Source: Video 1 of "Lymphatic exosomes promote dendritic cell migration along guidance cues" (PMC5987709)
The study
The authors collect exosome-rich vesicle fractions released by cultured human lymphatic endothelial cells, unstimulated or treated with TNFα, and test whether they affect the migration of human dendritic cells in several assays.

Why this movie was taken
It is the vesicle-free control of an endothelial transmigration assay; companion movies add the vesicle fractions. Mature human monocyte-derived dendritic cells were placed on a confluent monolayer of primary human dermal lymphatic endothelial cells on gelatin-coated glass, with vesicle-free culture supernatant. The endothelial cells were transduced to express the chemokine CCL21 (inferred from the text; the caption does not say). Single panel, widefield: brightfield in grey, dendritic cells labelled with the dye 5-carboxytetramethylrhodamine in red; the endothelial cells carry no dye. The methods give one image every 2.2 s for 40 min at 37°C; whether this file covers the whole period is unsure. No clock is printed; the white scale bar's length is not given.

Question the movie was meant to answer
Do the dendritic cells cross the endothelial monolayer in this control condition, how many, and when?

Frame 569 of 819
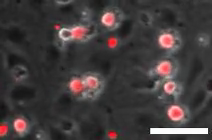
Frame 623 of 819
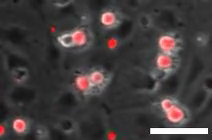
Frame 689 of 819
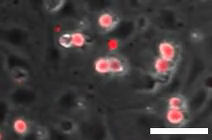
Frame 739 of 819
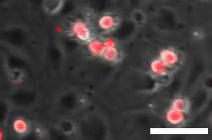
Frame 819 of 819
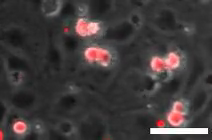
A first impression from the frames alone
The pair carries the small labelled body away from its long-held site, favouring capture over simple overlap. Seen: the body stays almost at one spot for many minutes. The lower-left pair touches it around frame 725, and it is still distinct at 739 and 748. By 772 it forms a lobe inside the pair's outline. By 795-819 the pair has moved off the original site, and no separate labelled body remains there. Inference: if the cells had only passed over the body, it should have been left behind, so adhesion-driven dragging or engulfment fits better than the overlap left open in the notes. Mature dendritic cells are generally considered less phagocytic, so uptake of a dying cell or fragment would be notable. Dragging on the surface cannot be separated from internalisation here.

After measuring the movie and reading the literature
Dendritic cell pair sweeps up labelled debris
In one event, two touching dendritic cells meet a small, bright, probably dead labelled remnant, which leaves its site with them and ends within their outline; whether it was pulled, pushed, stuck or swallowed cannot be told.

This is one event. Of four encounters found by eye between a haloless red body and a living dendritic cell, one ended in lasting association and three did not. No test of death, pulling force or uptake is possible: there is no viability dye, depth series or pH label.

The body is best read as a dead or permeabilised dendritic cell, or a piece of one. It drifts in as a blurred disc, comes into focus by about frame 45 and never shows the halo of living cells. Similar bodies settle in Video 3 and appear unmarked in the TNFα series of Figure 4d. It is unlike cells that have crossed the endothelium, which the authors describe as spread and dimmer. Death is an inference.

The observation holds. After wandering early, the body is nearly parked from frame 300 to 705. The pair's outline meets it between 705 and 713. Up to frame 765, while it is still distinct, it moves about 8 µm left, with the two cells moving about 6-7 µm the same way. It then sinks into their outline. Its old site is empty by 761, so overlap with a stationary object is excluded. Dye in the cluster stays well above that of the pair alone.

Several measurements weaken the capture reading. The cluster's dye first exceeds body plus pair by 15% and then falls 14%. After about 780 the fitted body position is unreliable, because the same fit invents a middle object in the pair alone, and by 819 two cells explain the image about as well as before contact. A body in Video 3 travelled 22 px with no labelled cell detected within 13 px. A second cell group presses in from above at 749-785. Adhesion is therefore favoured at about 55%, over pushing and coincidental drift. Engulfment is possible but unshown: in widefield, a body on, under or inside the cells looks the same.

The paper scores these movies for transmigration; the text passages, Figure 4 and the supplement passages read mention no debris or its capture. Matured human monocyte-derived dendritic cells are already known to take up dead cells (PMC5045195). What remains is a single ambiguous live example of a known kind. Its practical point is small: compact haloless red bodies should not be counted as transmigrated cells.

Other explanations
1. Pushing by the upper cell group, which reaches the body at 749-785 when it moves down. For: timing. Against: leftward drift with the pair began earlier (4.5 px, 717-749). About 20%; may act with adhesion.
2. Independent drift of a loosely held body that happens to coincide. For: the 22 px Video 3 path; its own 7.2 px per 100 frames early on. Against: nearly parked for 15 min before contact, and movement matches the pair in direction and size. About 15%.
3. Overlap with a stationary body. Refuted: old site empty by 761.
4. Floated away or bleached. Disfavoured by cluster dye and control cell, though the sum is not strictly conserved. Under 5%.
5. Cell beneath the monolayer. Disfavoured: authors describe transmigrated cells as spread and dimmer, as in V3. Under 5%.
6. Living dendritic cell joining a cluster. Clustering is frequent, but it has no halo or protrusions. About 5%.
7. Engulfment (a subset of the best explanation). Not separable in widefield from lying on or under the cells.

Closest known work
Nearest: PMC5045195 (opened at passages): human monocyte-derived dendritic cells, including LPS- or cytokine-matured ones, take up apoptotic neutrophils; necrotic ones were taken up too. Same: cell type, dead-cell uptake after maturation. Differs: neutrophil prey, no live view or endothelium. Left as new: only one live, ambiguous association with a labelled remnant on lymphatic endothelium.
PMC11148234 (opened at passages): review of dendritic cell efferocytosis; alpha-v-beta-5 and CD36 fall with maturation. Same process, no live event.
PMC11294460 (opened with keywords, no match; abstract): dendritic cell transmigration at lymphatic multicellular junctions; same assay family.
Abstracts only: PMC7396436, immature dendritic cells engulf apoptotic neutrophils; PMC4488505, plasmin enhances uptake of necrotic cells; PMC6783514, homotypic clusters in culture.

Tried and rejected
Stationary overlap, stage drift and bleaching rejected. Late Gaussian positions and the exact dye match dropped as strong evidence. Dye sum as proof of uptake rejected: it cannot tell inside from on top. An automatic search for body-cell contacts found none under 4 px, but it also missed the contacts visible by eye (dim cells fall below threshold, merged objects drop out), so its null does not count. It also flagged one V2 object at 471-561 that sits where a check shows a spreading cell.
Encounters without capture: Video 1, a lamella reaches this body at about 139-177 and withdraws, moving it little; Video 1, a second body passes behind the scale bar at 765-781 beside a pair and emerges free; Video 3, about 281-341.

